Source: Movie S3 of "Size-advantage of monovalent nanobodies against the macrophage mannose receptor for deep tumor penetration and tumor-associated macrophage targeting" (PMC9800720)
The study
The authors inject fluorescent anti-MMR nanobodies, in monovalent (one binding unit) or bivalent (two linked units) form, into mice and use intravital microscopy to follow them in blood and tissue of liver, muscle and tumour.

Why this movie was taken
It is one of three liver conditions (monovalent alone, bivalent alone, and this combination). A healthy, anaesthetised mouse (C57BL/6 background) received 32 nmol of unlabelled bivalent nanobody i.p. 1 h before 2 nmol of Cy5-labelled monovalent nanobody, given i.v. about 20 s after filming began. Green: FITC-dextran in the blood, showing the liver vasculature. The Cy5 nanobody is the second colour, presumably red (the caption does not say). Single panel, confocal Z-stacks of the exposed liver, 20x objective, about 4.7 s per stack; printed clock (min:s) 00:00 to 23:25. Scale bar 100 µm.

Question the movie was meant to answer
After the unlabelled bivalent pre-dose, when and where does the labelled monovalent nanobody signal appear in the liver, and how does it change over time?

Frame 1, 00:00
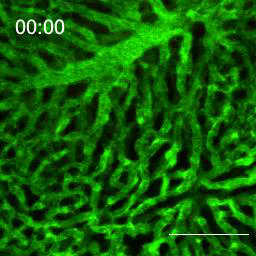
The blood-filled network is the liver's microcirculation. FITC-dextran outlines sinusoids that branch, rejoin and open into a wide venule, probably a central vein, although a still frame cannot show flow direction. The dark, unlabelled spaces between the sinusoids are mostly plates of hepatocytes, which exchange solutes with plasma through the fenestrated endothelium.

From other work, liver sinusoidal endothelial cells carry abundant MMR, an endocytic receptor that clears mannosylated glycoproteins and collagen fragments from blood, and some Kupffer cells express it too. Because these cells line or sit within the sinusoids, they meet a circulating nanobody immediately and can act as a large sink for it. The bivalent pre-dose, in 16-fold molar excess, should already have occupied or internalised much of this accessible receptor. The labelled monovalent nanobody therefore tests how much binding capacity remains: free receptor should retain Cy5 along sinusoid walls, whereas blocked receptor should let it pass with the blood and fall as the kidneys filter this small protein.

At this moment the labelled nanobody has not been injected. The sinusoids are well filled with dextran, and no Cy5 signal stands out from faint background speckle, so this is the baseline. The unlabelled pre-dose is invisible, so receptor occupancy cannot be read directly.

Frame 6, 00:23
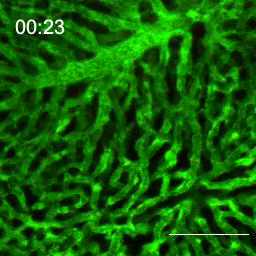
The liver is still at baseline: no Cy5 nanobody can be distinguished along the sinusoid walls or in the venous blood, even though the clock has just passed the nominal injection time of about 20 s. This absence says nothing yet about receptor blockade. An intravenous bolus must first cross the heart and lungs, then reach the sinusoids through the hepatic artery or, somewhat later, through the gut and portal vein. That takes at least several seconds in a mouse, and the injection time is itself approximate.

FITC-dextran stays within the same sinusoids and wide venule with no sustained gain or loss, and the hepatocyte plates remain dark, so the vascular space is stable and well filled before the tracer arrives. The Cy5 channel shows only a faint copy of the dextran-filled vessels, about a sixth as bright and steady since the start, and almost nothing in the hepatocyte plates. It is therefore probably spill-over from dextran rather than hepatocyte autofluorescence, and it sets the background that any real nanobody signal must exceed.

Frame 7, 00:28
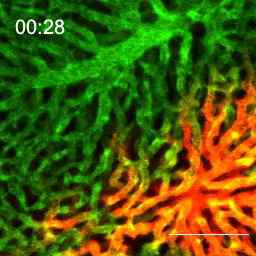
The Cy5 nanobody bolus has reached the liver, and its path reveals the direction of blood flow. Within one stack interval, Cy5 floods a hub where sinusoids radiate outward, while the wide venule and the sinusoids around it still carry only dextran. The hub is therefore probably a portal inlet, and the wide venule a downstream central vein, as first proposed. The weak dextran signal at the hub before arrival suggests that this inlet lies partly out of the focal depth.

The front is ragged: some sinusoids have filled more than 100 µm from the hub while close neighbours have barely any Cy5, as expected if path length and flow speed differ between channels. Covering that distance in under 5 s requires flow rather than diffusion.

Cy5 fills whole lumens alongside dextran, so this is mostly nanobody in plasma. Such first-pass filling would occur with or without free MMR; blockade can be judged only by what remains on the walls as plasma clears.

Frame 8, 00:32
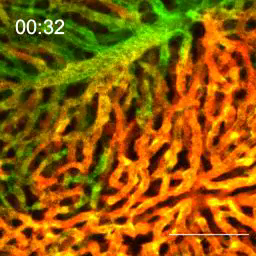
The Cy5 nanobody has now crossed the lobule and is entering the wide venule, which fits a central vein draining the sinusoids fed by the hub. The two lie nearly 200 µm apart, and the venule turned from dextran-only to mixed signal within one stack. Sinusoids on its far side also carry Cy5, in streaks strongest away from the venule, so a second inlet outside the field probably feeds them and flow converges from both sides.

Mixing is incomplete: one end of the venule still carries mostly dextran, and a few sinusoids lag behind filled neighbours, probably because they are slowly perfused or on longer paths.

At the hub Cy5 has already dimmed, and nearby sinusoids show less Cy5 relative to dextran, suggesting the bolus peak has passed the inlet. Some nanobody therefore escapes first-pass capture, as blockade predicts, but incomplete extraction by free MMR could look the same. Signal still fills lumens, so wall binding cannot yet be separated from plasma.

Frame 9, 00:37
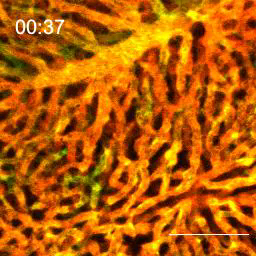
The Cy5 nanobody now fills almost the whole lobule, including the central vein. In one stack the vein rises from about half to nearly all of the Cy5 level it will reach, and sinusoids on its far side fill too, so inflow from both sides has largely caught up. Central-vein endothelium generally carries far less MMR than sinusoidal endothelium, so Cy5 across this wide lumen is mostly free nanobody that got through the sinusoids. This confirms substantial first-pass escape, but cannot by itself establish blockade.

Sinusoids with the same dextran brightness as the vein carry only about 5% more Cy5 relative to dextran, and much of the Cy5 signal is at the top of the display range. Such a small difference is explained as well by the vein still receiving dextran-rich blood from slower paths as by nanobody held on walls or in the space of Disse.

A small cluster of mid-lobular sinusoids remains dextran-rich beside filled neighbours, as it was one stack ago, supporting slow local perfusion. Most hepatocyte plates stay comparatively dark, with no clear uptake.

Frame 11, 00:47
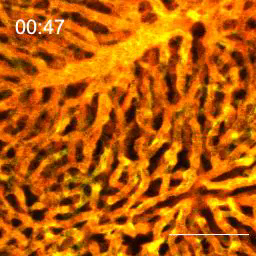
The Cy5 nanobody is passing from a first-pass wave to a more even distribution in the blood. The last lagging channels are filling: dextran-rich patches beside the central vein gain Cy5 first, while the mid-lobular cluster catches up more gradually, from about 70% of its neighbours' Cy5-to-dextran mixture at 00:37 to about 90% now. Those sinusoids are therefore perfused, only slowly.

Cy5 reaches its highest level in vein and sinusoids together at about 00:42-00:51. Sinusoids as bright in dextran as the vein now differ from it by only a few percent, so delayed arrival was probably the main cause of the earlier difference. Many vessels sit at the top of the Cy5 display range, which would hide a modest extra amount on endothelial MMR or in the space of Disse.

Mouse blood recirculates within several seconds, so mixing through the body probably explains the levelling; kidney filtration has had little time to contribute. No distinct wall-bound or punctate pattern emerges, and hepatocyte plates stay comparatively dark, so receptor blockade remains unresolved.

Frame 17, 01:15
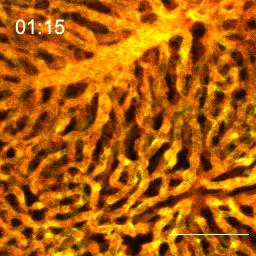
The Cy5 nanobody has moved from uneven arrival to circulating with the blood. The last mid-lobular laggards, still dextran-rich at 00:47, take on nearly the same mixture as their neighbours within about 10-15 s and keep it, which confirms slow but open perfusion.

Across the lobule, Cy5 then drifts slightly downward relative to dextran, in sinusoids and central vein alike. A parallel fall suggests that plasma nanobody is declining, probably through spread into tissue fluid elsewhere in the body and the start of kidney filtration, while the larger dextran stays in the vessels.

Sinusoids of the same dextran brightness as the vein now carry the same Cy5-to-dextran mixture as the vein, so arrival has evened out and nothing yet marks nanobody held on their walls. Dimmer channels look richer in Cy5, but there far-red light from deeper tissue and the capped Cy5 display in brighter vessels can produce the same look. Without sharp wall or punctate signal, blockade remains plausible but unproven.

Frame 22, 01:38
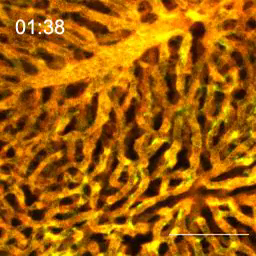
The circulating Cy5 nanobody continues its slow fall as plasma exchanges with the rest of the body. Over these 23 s the sinusoids and central vein shift gradually toward dextran, with no new wave or local front. Spread into extravascular fluid probably still dominates, with kidney filtration adding to it. Bleaching is a weaker explanation, because flowing blood keeps replacing the illuminated Cy5.

The faint Cy5 haze over some hepatocyte plates weakens too, so it is more likely exchangeable nanobody in the space of Disse or out-of-focus plasma than hepatocyte uptake. The portal hub, dim in dextran, remains among the most Cy5-weighted places, which supports depth as one cause of uneven Cy5 enrichment.

Small dextran-rich spots persist among the sinusoids between hub and vein. They may be sluggish segments or dextran taken up by scavenger cells. No Cy5-rich wall lining emerges as plasma falls, which mildly favours blockade, although much of the tracer is still in the lumens.

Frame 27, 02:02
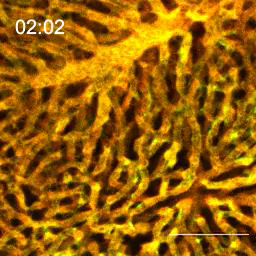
The circulating Cy5 nanobody keeps falling, smoothly and without a new front, as plasma loses it to tissue fluid elsewhere and, increasingly, to kidney filtration. The central vein serves as a rough plasma reference: it shifts further toward dextran, and the sinusoids shift with it rather than holding their Cy5. Most lobular signal therefore seems to exchange freely with blood. Strong capture by unoccupied MMR should instead make sinusoids increasingly Cy5-rich relative to the vein, with sharpening walls. Neither is present: sinusoids matched to the vein in dextran brightness are, if anything, about 5% lower in Cy5. This mildly favours blockade, although weak binding could still be hidden under the plasma signal.

The dextran-rich spots between hub and vein stay in place, with a Cy5-to-dextran mixture roughly half to two-thirds of the vein's that hardly changes. They were already bright in dextran before the nanobody arrived. Sluggish segments should by now have mixed, or even lag in losing Cy5, so that explanation weakens. Dextran taken up by Kupffer or endothelial cells, or cell autofluorescence, is more likely.

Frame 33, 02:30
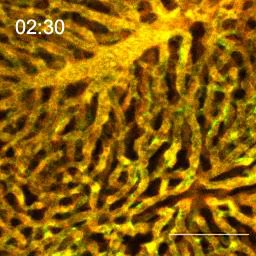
The Cy5 nanobody continues to wash out with plasma, and the sinusoids lose it in step with the vein. Over these 28 s both fall by about 11% relative to dextran, including the lobule areas farther from the hub on both sides of the central vein, so no sinusoidal excess opens up. Nanobody held by high-affinity binding to MMR would normally leave over many minutes or longer, and endocytosed Cy5 should stay in the cells. Most of the sinusoidal signal is therefore probably exchangeable, in plasma or the space of Disse, which again favours blockade.

Bleaching could erase stationary, bound Cy5 faster than flowing Cy5, and a small bound fraction could still hide under the plasma signal. No lasting Cy5-rich lining or puncta appear. The hub and one end of the vein remain Cy5-weighted, more consistent with depth than with local receptor, since large-vessel endothelium generally carries little MMR.

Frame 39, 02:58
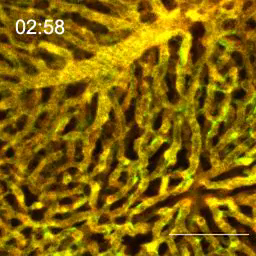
The Cy5 nanobody continues to leave the plasma, and the central vein now shows it clearly: its blood moves from Cy5-weighted to a nearly even mixture with dextran over these 28 s, in small steps with no new front. The sinusoids on both sides shift with it, so most of their Cy5 still behaves as exchangeable tracer, with no Cy5-rich lining or puncta building up. This again favours blocked MMR without proving it.

One sinusoid joining the vein on the side away from the hub brightens progressively from about 02:44, in dextran and Cy5 together. Nanobody binding would raise Cy5 alone, so better filling or a slight focal shift is more likely. The vein edge nearby also sharpens, which favours focus; because depth affects FITC more than Cy5, part of the local shift toward dextran may not be clearance.

The dextran-rich spots between hub and vein stay put, as expected for cell-associated signal.

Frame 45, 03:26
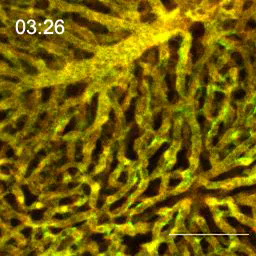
The plasma continues to lose Cy5 nanobody slowly: the central vein and most sinusoids drift a little further toward dextran over these 28 s, with no new front. Sinusoidal walls still gain no Cy5-rich lining or puncta, so this adds only modest support for blocked MMR, and residual binding could still be hidden under the plasma signal.

The sinusoid that had brightened where it joins the vein, on the side away from the hub, now reverses. It stays bright until 03:03, dims over about the next 10 s, and remains dim. Dextran and Cy5 fall together, so selective nanobody release cannot explain it. A small tissue movement taking the vessel out of focus is most likely, though a temporary drop in plasma filling is possible. Either way, the earlier brightening was transient and says little about receptor binding.

The dextran-rich spots between hub and vein persist, still consistent with cell-associated signal.

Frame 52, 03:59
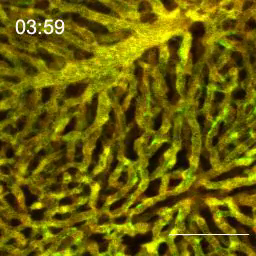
The plasma keeps losing Cy5 nanobody at a slow, steady pace, without a second wave. Over these 33 s the blood in the central vein passes from a nearly even mixture to slightly dextran-weighted, and sinusoids on both sides shift with it. Dextran brightness holds roughly steady, so the shift mainly reflects Cy5 leaving, probably by kidney filtration plus continued spread into tissue fluid.

A few narrow, dim segments beside the vein and the core of the portal hub stay relatively Cy5-weighted. They are weak in dextran and do not gain Cy5, so depth explains them at least as well as nanobody held on MMR. The sinusoids as a whole still develop no Cy5-rich lining or puncta, consistent with blockade, although bound tracer could remain below the plasma signal.

The dextran-rich spots keep their places along the sinusoids despite flowing blood, as expected if scavenger cells hold the dextran, but autofluorescence remains possible.

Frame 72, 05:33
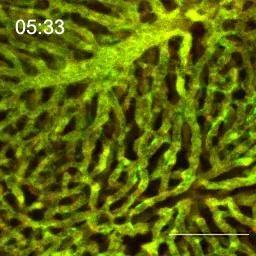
The plasma is now clearly dextran-dominated as Cy5 nanobody continues to leave it. Over these 94 s the central vein passes stepwise from slightly to strongly dextran-weighted, and most sinusoids follow without a second wave. About five minutes after injection, kidney filtration of this small protein probably accounts for a growing share of the loss, alongside continued spread into tissue fluid. Dextran in the vein also looks somewhat brighter, perhaps from a small focus change, so the shift in the mixture probably overstates clearance.

With less plasma Cy5 to hide it, bound nanobody should be easier to see, yet sinusoids gain no continuous Cy5-rich lining, which strengthens the case for blocked MMR. Faint Cy5-weighted flecks remain along some sinusoid margins, mainly around the portal hub and in other areas away from the vein. They do not clearly build up, so they could be slight residual binding, nanobody still in the space of Disse, or tissue background.

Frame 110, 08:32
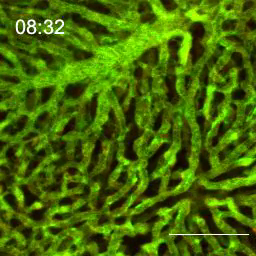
The Cy5 nanobody has largely left the blood: Cy5 in the central vein is down to about 30% of its displayed peak, and the fall continues smoothly to the end of these three minutes. FITC-dextran stays in the vessels, so small-protein loss through the kidneys probably dominates by now, as known for anti-MMR nanobodies (PMC6340911). Sinusoids now lag the vein slightly, by about 5% on its far side and 15% in the lobule toward the hub, but they keep falling too, so their Cy5 is still mostly exchangeable. In the companion movie of monovalent nanobody alone, the sinusoids away from the vein already carry almost twice the vein's Cy5-to-dextran mixture at this clock time. The small lag here is therefore the strongest support yet for blocked MMR, although a faint bound fraction or bleaching cannot be excluded.

Several short sinusoid segments bright in both tracers at 05:33 are only transient: the brightest, near the vein, fills for about 10 s and has largely emptied by 05:43, and others dim within the next half minute or so. They were probably plasma-rich stretches with few red cells, refilled as flow changed, though small focus shifts remain possible. A few compact bright spots at the lobule edge keep more Cy5 than their neighbours; sluggish plasma or scavenger-cell uptake could explain them.

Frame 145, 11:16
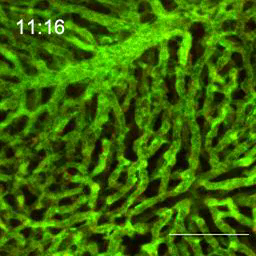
The blood keeps losing Cy5 nanobody: over these 164 s Cy5 in the central vein falls by about a quarter, to roughly a fifth of its displayed peak. The sinusoids fall more slowly, so they do not reach the vein's mixture but end about 17% richer in Cy5 relative to dextran, and most so in the lobule toward the hub. Nanobody draining from the space of Disse or sluggish plasma, slight residual binding, or a faint tissue background that stays as plasma clears could each leave such an excess. Thin Cy5-weighted flecks persist along some sinusoid margins but do not build into a lining. Blockade therefore remains the favoured reading, as the excess is far smaller than the lining left by monovalent nanobody alone.

Local plasma filling keeps changing. A sinusoid between vein and lobule edge brightens from about 10:48, mainly in dextran, as expected if the plasma entering it is already poor in Cy5. Of the compact bright spots at the lobule edge, one fades by about 10:50 and an elongated neighbour shrinks at about the same time. Their loss favours trapped plasma that was later washed out over scavenger-cell uptake, although a small focus shift could contribute.

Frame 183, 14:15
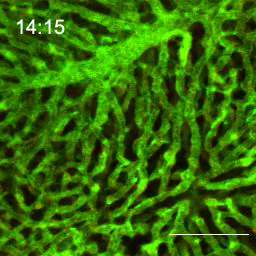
The blood goes on losing Cy5 nanobody slowly, while plasma filling within individual sinusoids keeps changing. Over these three minutes Cy5 relative to dextran falls by a further 20-25% in the central vein and somewhat less in the sinusoids, which end about 25% richer than the vein. That is a difference in a weak remnant, since vein Cy5 is now below a fifth of its displayed peak. The thin Cy5-weighted flecks along some sinusoid margins neither join into a lining nor clearly grow, so blockade remains favoured, with weak residual binding or tissue background still possible.

In the lobule away from the hub, a sinusoid curving around a hepatocyte patch fills with dextran between about 11:50 and 12:17 and stays mostly open. Nearby, a short dextran-rich plug builds up from about 12:20, lasts until 13:05 and is gone at 13:09, while a pocket beside one end of the vein lasts from about 12:17 to 14:10. Passing red cells or white cells probably redistribute plasma this way, though small focus shifts could contribute.

One rounded dextran-bright spot holds its place as the segment attached to it dims. Its Cy5 cleared along with the vein's from the third minute onward, which fits a sinusoid running vertically through the stack better than dextran stored in a scavenger cell.

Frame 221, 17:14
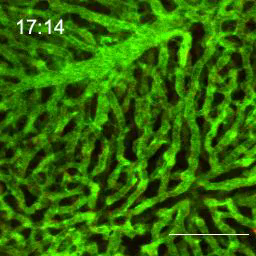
The lobule is approaching, but has not reached, a steady tracer balance: over these three minutes the central vein and sinusoids stay strongly dextran-dominated while Cy5 relative to dextran falls by roughly another 15%. Vein Cy5 is about 15% of its displayed peak, so little free nanobody remains to clear, and the sparse Cy5-weighted flecks along sinusoid margins still form no lining. Blocked MMR remains the favoured reading, although retention this weak cannot be separated from tissue background or bleached bound tracer.

Local filling keeps changing. In the lobule away from the hub, one sinusoid brightens by 16:45 and stays bright, while the segment attached to the rounded dextran-bright spot refills by 17:14. Both gain mainly dextran, as expected when plasma poor in nanobody enters, probably as blood-cell traffic shifts, though focus may contribute. A compact spot at the lobule edge is filled at 14:20-14:39, dims, is bright again from about 15:02 to 16:17 and then mostly empties, too inconstant for a loaded scavenger cell.

The rounded spot itself holds throughout, with a Cy5-to-dextran mixture close to that of other plasma-filled vessels, so a sinusoid running vertically through the stack remains its likelier identity.

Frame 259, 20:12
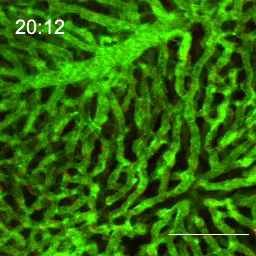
The lobule stays dextran-dominated while the remaining Cy5 nanobody leaves slowly: over these three minutes Cy5 relative to dextran falls by about 15% in the central vein and 10% in the sinusoids. The few Cy5-weighted flecks recur at the same sinusoid margins, for example beside an elongated hepatocyte gap, so they belong to fixed tissue rather than flowing plasma. They neither grow nor join into a lining. Sinusoids are now about 35% richer in Cy5 than the vein, whereas in the companion movie of monovalent nanobody alone they are about threefold richer at this clock time. Slight residual binding to MMR or weak cell background could explain the small excess, and neither would contradict largely blocked receptor.

Plasma filling still fluctuates locally. In the lobule away from the hub, the sinusoid beside that gap brightens in dextran at about 18:10-18:30, again near 18:57 and from 19:25 to 19:50, and has faded by 20:03, while a neighbour brightens at about 18:05-18:30 and then dims. Such reversals fit intermittent blood-cell traffic, with small focus shifts possible.

The rounded dextran-bright spot holds while its attached segment, refilled at 17:14, dims again by 17:42. The spot's mixture stays close to that of nearby plasma, so a vertical sinusoid explains it better than scavenger-cell uptake.

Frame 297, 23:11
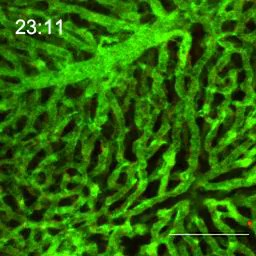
The lobule nears a steady tracer balance at the end of filming, with only a slow further loss of Cy5 nanobody. The central vein and sinusoids stay dextran-dominated, and the Cy5-weighted margin flecks recur without joining into a lining. Over the whole movie, Cy5 nanobody floods the liver with blood, passes into the vein and washes out, leaving sinusoids about a third richer than the vein in a very weak remnant. In the companion movie of monovalent nanobody alone, bright Cy5 remains along the sinusoids, about three times the vein's mixture. The contrast strongly supports MMR largely blocked by the pre-dose, as does the lower liver uptake of anti-MMR nanobody reported with excess unlabelled nanobody (PMC8132149, PMC6340911), although each movie is one animal.

A compact Cy5-rich body, about 5 µm across, enters the field beside the portal hub. It sits at the field edge until about 21:20, moves inward by roughly 6 µm by 21:55, pauses for about a minute and then shifts another 2-3 µm by 23:11, while the surrounding sinusoids barely shift. Such stop-and-go movement could be a crawling immune cell or fragment carrying nanobody; an autofluorescent cell or a slowly displaced aggregate could look the same. One such body does not indicate general receptor binding.

Plasma filling still fluctuates: a sinusoid between hub and vein flashes bright in dextran at about 21:37, fades and refills from about 23:00, while another off to the side fills from about 20:40 to 22:43 and then dims.

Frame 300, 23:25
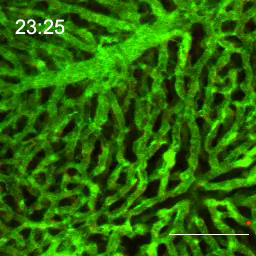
The lobule ends filming at its near-steady tracer balance. Over these last 14 s the central vein and sinusoids stay dextran-dominated, with no detectable further loss of Cy5 nanobody and no Cy5-rich lining. The sparse flecks along sinusoid margins remain faint, so largely blocked MMR is still the favoured reading, with slight residual binding or cell background possible.

Perfusion continues on a timescale of seconds. A short dextran-rich plug in a sinusoid off to the side of the hub-to-vein path is present at 23:11, gone by 23:15 and does not return, as expected if plasma between blood cells is swept onward. The swollen dextran-rich segment between hub and vein stays filled.

The compact Cy5-rich body beside the hub changes outline slightly without clear net movement. At its earlier few µm per minute it would travel only about 1 µm in this time, so this neither supports nor weakens the crawling-cell idea.

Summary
Liver sinusoids carry blood from portal inlets past hepatocyte plates to a central vein. Their endothelium is known from other work to bear abundant MMR, so free receptor should hold circulating nanobody on the walls. At 00:00-00:23 only FITC-dextran fills the vessels. Cy5 nanobody floods a probable portal hub by 00:28, reaches the central vein at 00:32 and fills almost the whole lobule by 00:37. A slowly perfused mid-lobular cluster catches up by about 01:00. Nanobody peaks at about 00:42-00:51 and then declines relative to dextran without a second wave: Cy5 in the vein is a little under half its displayed peak by 05:33, about 30% by 08:32, 20% by 11:16 and 12% at the end. Vein and sinusoids fall together for about five minutes; afterwards the sinusoids lag, ending about a third richer in Cy5 than the vein in a very weak remnant. Kidney filtration and spread into other tissues probably drive the fall. It slows but continues to the end, while plasma filling fluctuates in individual sinusoids.

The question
The labelled nanobody appears at 00:28 at the portal hub, spreads through sinusoidal lumens and the central vein by 00:37, and is nearly evenly distributed by 00:47-01:15. It then fades with the blood, mostly by 08:32-11:16, leaving faint flecks at sinusoid margins but no continuous wall lining up to 23:25. The movie answers when and where clearly; 00:23-00:47, 02:58, 05:33 and 11:16 show it best. Why it fades needs the companion movie of monovalent nanobody alone: there Cy5 stays along the sinusoids, about three times the vein's mixture by 20:12-23:11, against about 1.3 times here. Lower liver uptake after excess unlabelled nanobody is also reported (PMC8132149, PMC6340911). Together these strongly support MMR blocked by the pre-dose. Single animals, a capped Cy5 display in the first minutes, bleaching and tissue background limit the reading, and slight residual binding cannot be excluded.

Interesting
1. Neighbouring sinusoids receive nanobody at different times, and one mid-lobular cluster lags by tens of seconds. Slow flow or longer paths could make drug exposure uneven within a lobule. The delay is clear, its cause uncertain. Repeated boluses with red-cell velocity tracking would test it.

2. Small dextran-rich spots, present before the nanobody arrives, persist along sinusoids with less Cy5 than plasma, while nearby plasma plugs come and go. The spots could be Kupffer or endothelial cells that took up dextran, and the plugs could reflect intermittent blood-cell traffic. Not every fixed spot qualifies: one rounded spot follows the plasma mixture and is more likely a vertical sinusoid. Confidence is moderate for traffic, low for uptake, since autofluorescence or a focus shift could look similar. F4/80 and endothelial labels, labelled blood cells and faster volumetric imaging would separate these.

3. A compact Cy5-rich body beside the hub, about 5 µm across, moves roughly 10 µm between about 21:20 and 23:11, with a pause of about a minute. It could be a crawling immune cell or fragment carrying nanobody, an autofluorescent cell or an aggregate. Its identity is very uncertain. Myeloid reporter mice, an uninjected control and a non-binding Cy5 nanobody would help.

